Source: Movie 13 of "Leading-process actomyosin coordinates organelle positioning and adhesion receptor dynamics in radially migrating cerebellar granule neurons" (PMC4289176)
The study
The authors culture cerebellar granule neurons from postnatal day 7 mice, introduce fluorescent probes by nucleofection, and film the neurons as they migrate along glial fibres. They ask how organelles and cell adhesions behave during migration and whether the actomyosin cytoskeleton has a part in this.

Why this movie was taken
It is part of the description of the primary cilium and the actin cytoskeleton in the same living neuron, with no drug added. Red is Arl13b-KO2, which labels the primary cilium; green is EGFP-UTRCH-ABD, the actin-binding domain of utrophin, which reports stable F-actin. The glial fibre is not labelled. Single panel, spinning-disk confocal; the methods give z-stacks of 13 sections over 10 µm, but how the stacks are displayed here is not stated. One frame about every 5 min for 35 min; the printed clock (h:min:s) runs from 00:15:45 to 00:50:47. Scale bar 10 µm.

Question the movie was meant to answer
Where is the primary cilium relative to F-actin and to the rest of the neuron, and does this change over time?

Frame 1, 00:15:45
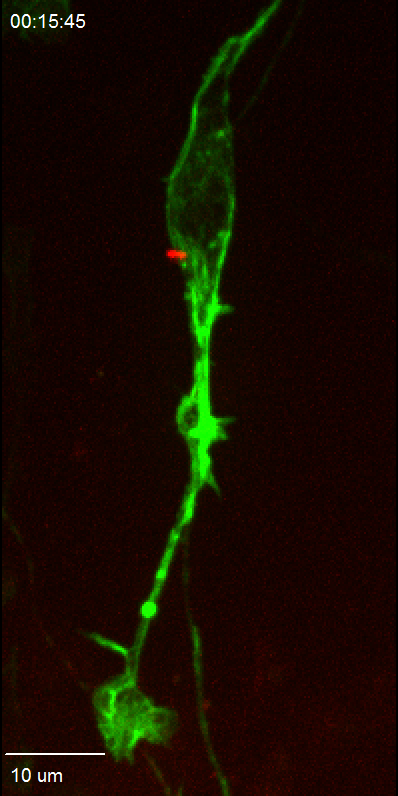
A cerebellar granule neuron migrates by extending a leading process along a glial fibre and then moving its soma after it in steps. In granule neurons, other work places the centrosome ahead of the nucleus and finds actomyosin flow in the proximal leading process, which is thought to help draw centrosome and soma forward. The primary cilium grows from the mother centriole, so Arl13b-KO2 also hints at where the centrosome lies, although the centrosome itself is unlabelled. The utrophin probe reports stable F-actin, and the movie asks whether cilium and actin keep a fixed relationship over time.

Here the neuron is strongly polarised. Its spindle-shaped soma has a thin actin cortex around a dim interior, presumably mostly nucleus. F-actin is concentrated in the thick process below, as bundles running from the soma base to a spiky, actin-rich swelling nearly 20 µm away; beyond it, the shaft thins and ends in a spread growth cone with a side branch just behind it. This is probably the leading process, but only soma movement can confirm that. The cilium, about 2 µm long, lies crosswise at the soma–process junction, at the cell's edge and beside the dense actin rather than within it.

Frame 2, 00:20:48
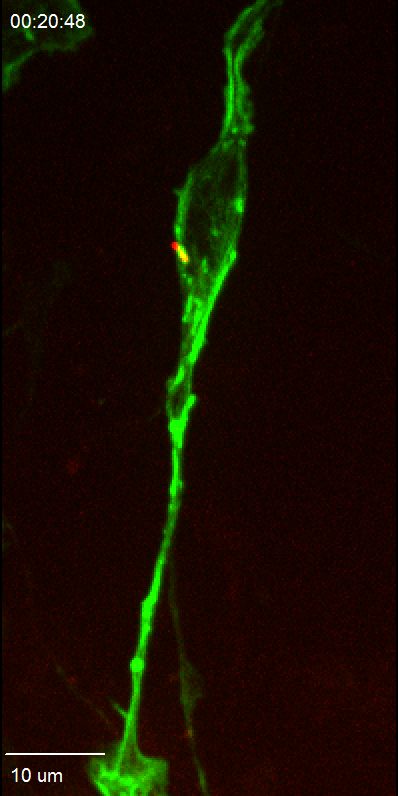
The neuron lengthens its leading process while drawing up its rear, which strengthens the earlier guess about polarity. The growth cone moves roughly 5–6 µm farther from the actin-rich swelling, and the bead and side branch travel with it. The shaft is therefore stretching or growing along its length, not only adding material at the tip. Behind, the tapered back of the soma collapses into a narrow trailing process with a pinched neck, probably by cortical contraction, though myosin is not labelled. The swelling loses its spikes and slims but stays about 17 µm from the cilium.

The cilium turns from crosswise to oblique and now sits on the flank of the lower soma. Its lead over the middle of the soma falls from about 7 to 5 µm, as if the cell body has begun to slide past it. It looks longer, about 2.5 µm, perhaps because it now lies flatter in the plane. Most of its length overlaps dense cortical F-actin, which may only be superposition in depth. I rely on distances within the cell because nearby features also shift.

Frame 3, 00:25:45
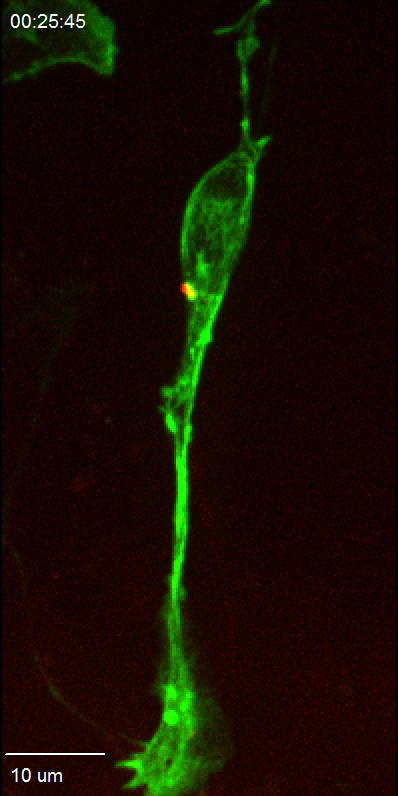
The neuron moves its cilium forward faster than its cell body. The cilium closes on the actin-rich swelling from about 17 to 13 µm, and its lead over the middle of the soma grows from about 5 back to 7 µm, so it is again at the soma–process junction. The soma's gain in the last interval is thus reversed, as if cilium and cell body take turns. That fits a centrosome advancing ahead of the nucleus, perhaps pulled by actomyosin or microtubule motors, none of which is labelled. The cilium remains at the cell's edge, and its inner end coincides with a bright patch of cortical F-actin; it looks shorter, about 1.8 µm, which may only be tilt.

The rear shrinks to a beaded thread, consistent with continued retraction. F-actin now forms a meshwork across much of the soma, leaving a dim rear pocket. The swelling is spiky again. Ahead, the bead moves about 6 µm farther from it, and the growth cone broadens backward around the bead, with dense actin patches that could be adhesion sites.

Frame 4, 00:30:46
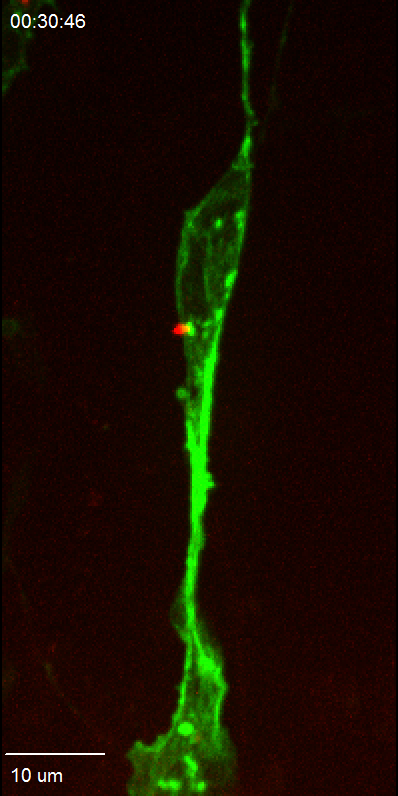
The soma and its cilium now advance together while F-actin gathers ahead of them. Relative to the bead near the growth cone, the cilium and the bulk of the soma each move forward roughly 3 µm, and the rear tapers into a longer neck. The cilium therefore keeps its place at the soma–process junction, suggesting that the cell body is following a centrosome that stays in front. It again lies crosswise, about 2 µm long, its outer end beyond the labelled cortex and its inner end over a small actin spot, so the earlier shortening was probably tilt.

The spiky swelling reorganises into a dense F-actin cable along the side opposite the cilium, thickest about 15 µm ahead of it, while the soma meshwork fades to edge patches. Forward actin flow or local assembly could explain this; myosin pulling remains a guess. The trailing thread persists out of view, so its continued retraction is not established. The growth cone's veil spreads farther back along the shaft.

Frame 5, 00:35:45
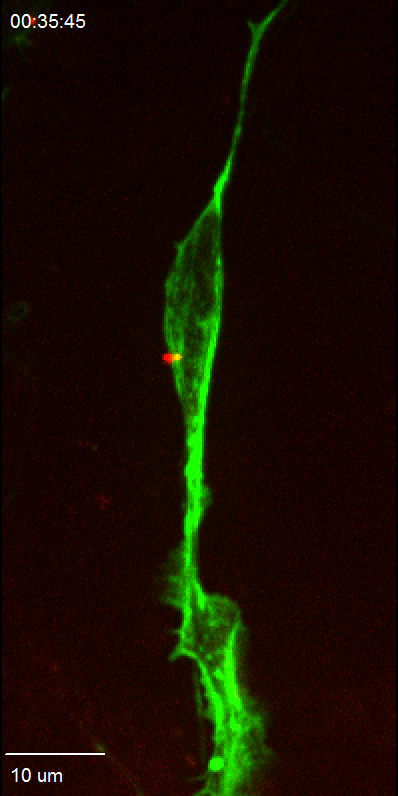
The neuron reorganises F-actin mainly in its distal leading process while the soma closes slightly on its cilium. The cilium's lead over the middle of the soma falls from about 7 to 5 µm, whereas the cilium stays roughly 40 µm behind the bead. The soma's broad front now flanks the cilium, probably because the cell body is catching up with the centrosome. Whether cilium and bead both pause or both advance cannot be told, because background features do not shift together. The cilium is still crosswise at the cell's edge, its outer end beyond the labelled cortex and its inner end again over a bright F-actin spot, and now lies beside the front half of the soma.

The thick F-actin cable ahead of the soma thins and dims, and actin now lines the soma more continuously, so the earlier build-up was transient. Farther forward, the veil reaches about 7 µm farther back from the bead and sprouts spiked lamellae on both sides, with strong bundles between them. These probably probe and grip the substrate, but adhesions are unlabelled. The trailing process persists with a spur, so it may still be anchored.

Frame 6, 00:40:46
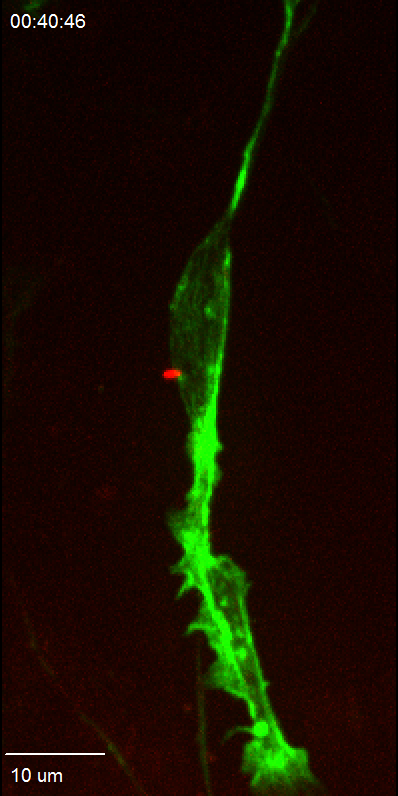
The neuron closes the gap between its soma and its distal leading process, with the cilium carried along. The cilium comes about 5 µm closer to the rounded rear lobe of the veil and about 4 µm closer to the bead, yet stays roughly 16–17 µm from the soma rear. Soma and probably centrosome therefore advance together while the proximal process shortens, although some of the shortening could come from the distal process being drawn back.

F-actin thickens again just ahead of the soma as the soma cortex and interior dim, so the build-up noted earlier recurs rather than simply dissipating. Actomyosin contraction of this segment would fit, but compression or local assembly could also thicken it. The cilium remains crosswise beside the front half of the soma, now almost free of F-actin overlap, with its inner end at the cortex. Distally, spiked lamellae persist along one side, while the shaft narrows to the bead before spreading into a ruffled growth cone. The trailing process remains extended.

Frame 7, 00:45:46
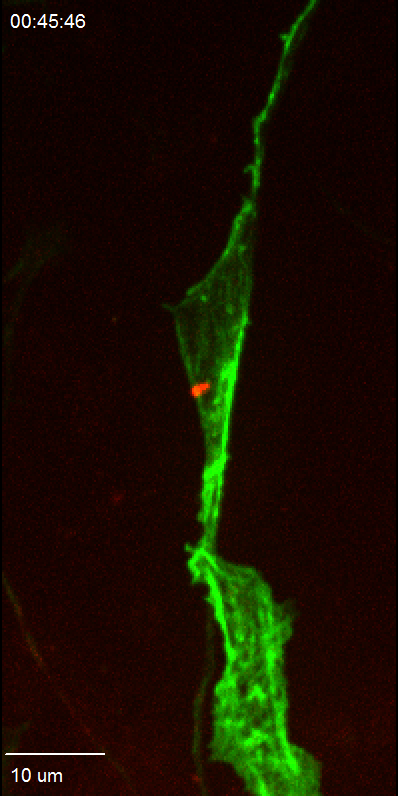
The neuron turns its distal leading process into a broad adhesive-looking sheet while its cilium advances within the cell body. The cilium moves from about 17 to 19 µm ahead of the soma rear but stays roughly 19 µm behind the veil's rear lobe, so probably the centrosome regains some lead while the soma lags. The soma becomes wedge-shaped, with a spiked rear shoulder and a tapered front, as if pulled forward against a lingering rear attachment. Yet the trailing process is now kinked rather than taut, so tension there may have eased.

The cilium tilts slightly and lies across the cortex, its inner end over the soma, reversing its near-separation from F-actin; rotation or depth overlap could explain this. The actin mass ahead of the soma thins, leaving a cable opposite the cilium, so it has again proved transient. Distally, the spiked lamellae collapse into a ridge as the opposite veil spreads and fills with actin patches. The bead is no longer identifiable, so growth-cone advance cannot be judged.

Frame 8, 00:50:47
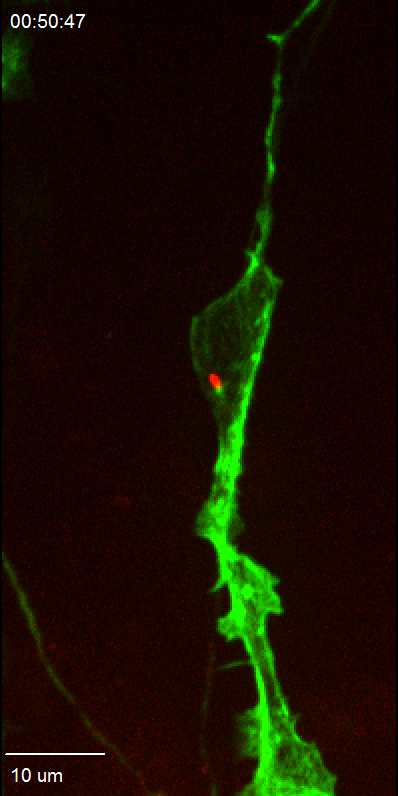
The neuron now draws its rear up behind a cilium that keeps its place relative to the distal process, so the soma recovers the lag seen in the last interval. The pinched soma rear closes from about 19 to 13 µm behind the cilium, a small bulge remains in the trailing process, and the wedge-shaped cell body rounds up. Rear cortical contraction would fit, though myosin is unlabelled. The trailing process straightens, so it is probably under tension again.

The cilium swings from crosswise to oblique, much as at 20:48, and lies wholly within the soma's front outline. Its front end meets a small F-actin spot, while the main cable still runs along the opposite side. F-actin thickens once more along the process ahead, most where a small veil flares. Across the movie the cilium therefore stays near the front of the soma, but its angle and actin overlap vary.

Distally, the broad sheet collapses midway into a narrow, bundled shaft between spread regions. Any grip that sheet provided was therefore short-lived.

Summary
The granule neuron moves in alternating steps: its leading process lengthens, then its cell body closes up behind. From 15:45 to 25:45 the cilium-to-bead distance grew from about 36 to 43 µm as the distal process extended and the soma's tapered rear shrank to a thread. By 40:46 it had fallen to about 37 µm, as the soma and cilium caught up, the distal process drew back, or both. The cilium's lead over the middle of the soma rose and fell: about 7 µm at 15:45, 5 at 20:48, 7 at 25:45–30:46, 5 at 35:45–40:46, 7 at 45:46 and 4.5 at 50:47. F-actin stayed rich in the proximal leading process, thickening and thinning repeatedly (thick at 30:46, 40:46 and, less so nearest the soma, 50:47), while broad veils spread and collapsed farther forward. This fits models from other work in which leading-process actomyosin positions the centrosome and pulls before the soma moves (PMC5331215), but myosin, nucleus and centrosome are unlabelled and nothing was perturbed. Background features shift by different amounts, so absolute speed is uncertain.

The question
The cilium lies near the front of the soma, on one flank, at or just behind the base of the leading process. The densest F-actin lies ahead of it, with the main cable often along the opposite side. This broad arrangement persists, but details change: the cilium sits at the soma–process junction at 15:45 and 25:45, and beside the front half of the soma at 35:45 and 40:46. It overlaps cortical F-actin most at 20:48 and 25:45, and barely at 40:46. It lies crosswise with its outer end beyond the labelled cortex at 15:45 and 30:46–40:46, but is oblique and wholly within the soma outline at 50:47. In olfactory-stream neurons the cilium emerges before nuclear movement and is later submerged (PMC9658458); a similar cycle is possible here. The movie answers the question clearly for position in this one neuron, but only partly for F-actin contact or emergence, because depth is unresolved and the membrane is unlabelled.

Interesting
1. A small F-actin spot often lies at the inner or front end of the cilium (25:45–35:45 and 50:47), but not at 40:46. It could be actin at the basal body, linking the centrosome to the cortex. The spot is moderately certain, its identity a guess; label centrin or pericentrin in the same cell and examine it in three dimensions at super-resolution.

2. The cilium stays on one flank while the thickest proximal cable often runs along the other. The neuron may have a side-to-side polarity, perhaps set by glial contact. The pattern is moderately certain, its cause a guess; label the fibre, score many neurons, and image cilium and myosin II together.

3. Veils with spiked lamellae form along the shaft behind the growth cone (35:45–45:46), then partly collapse by 50:47. They may be temporary grips against which the soma is pulled. Veil formation is certain, gripping is not; film paxillin or integrin with traction measurements, and cut a veil by laser to see whether the soma slows.

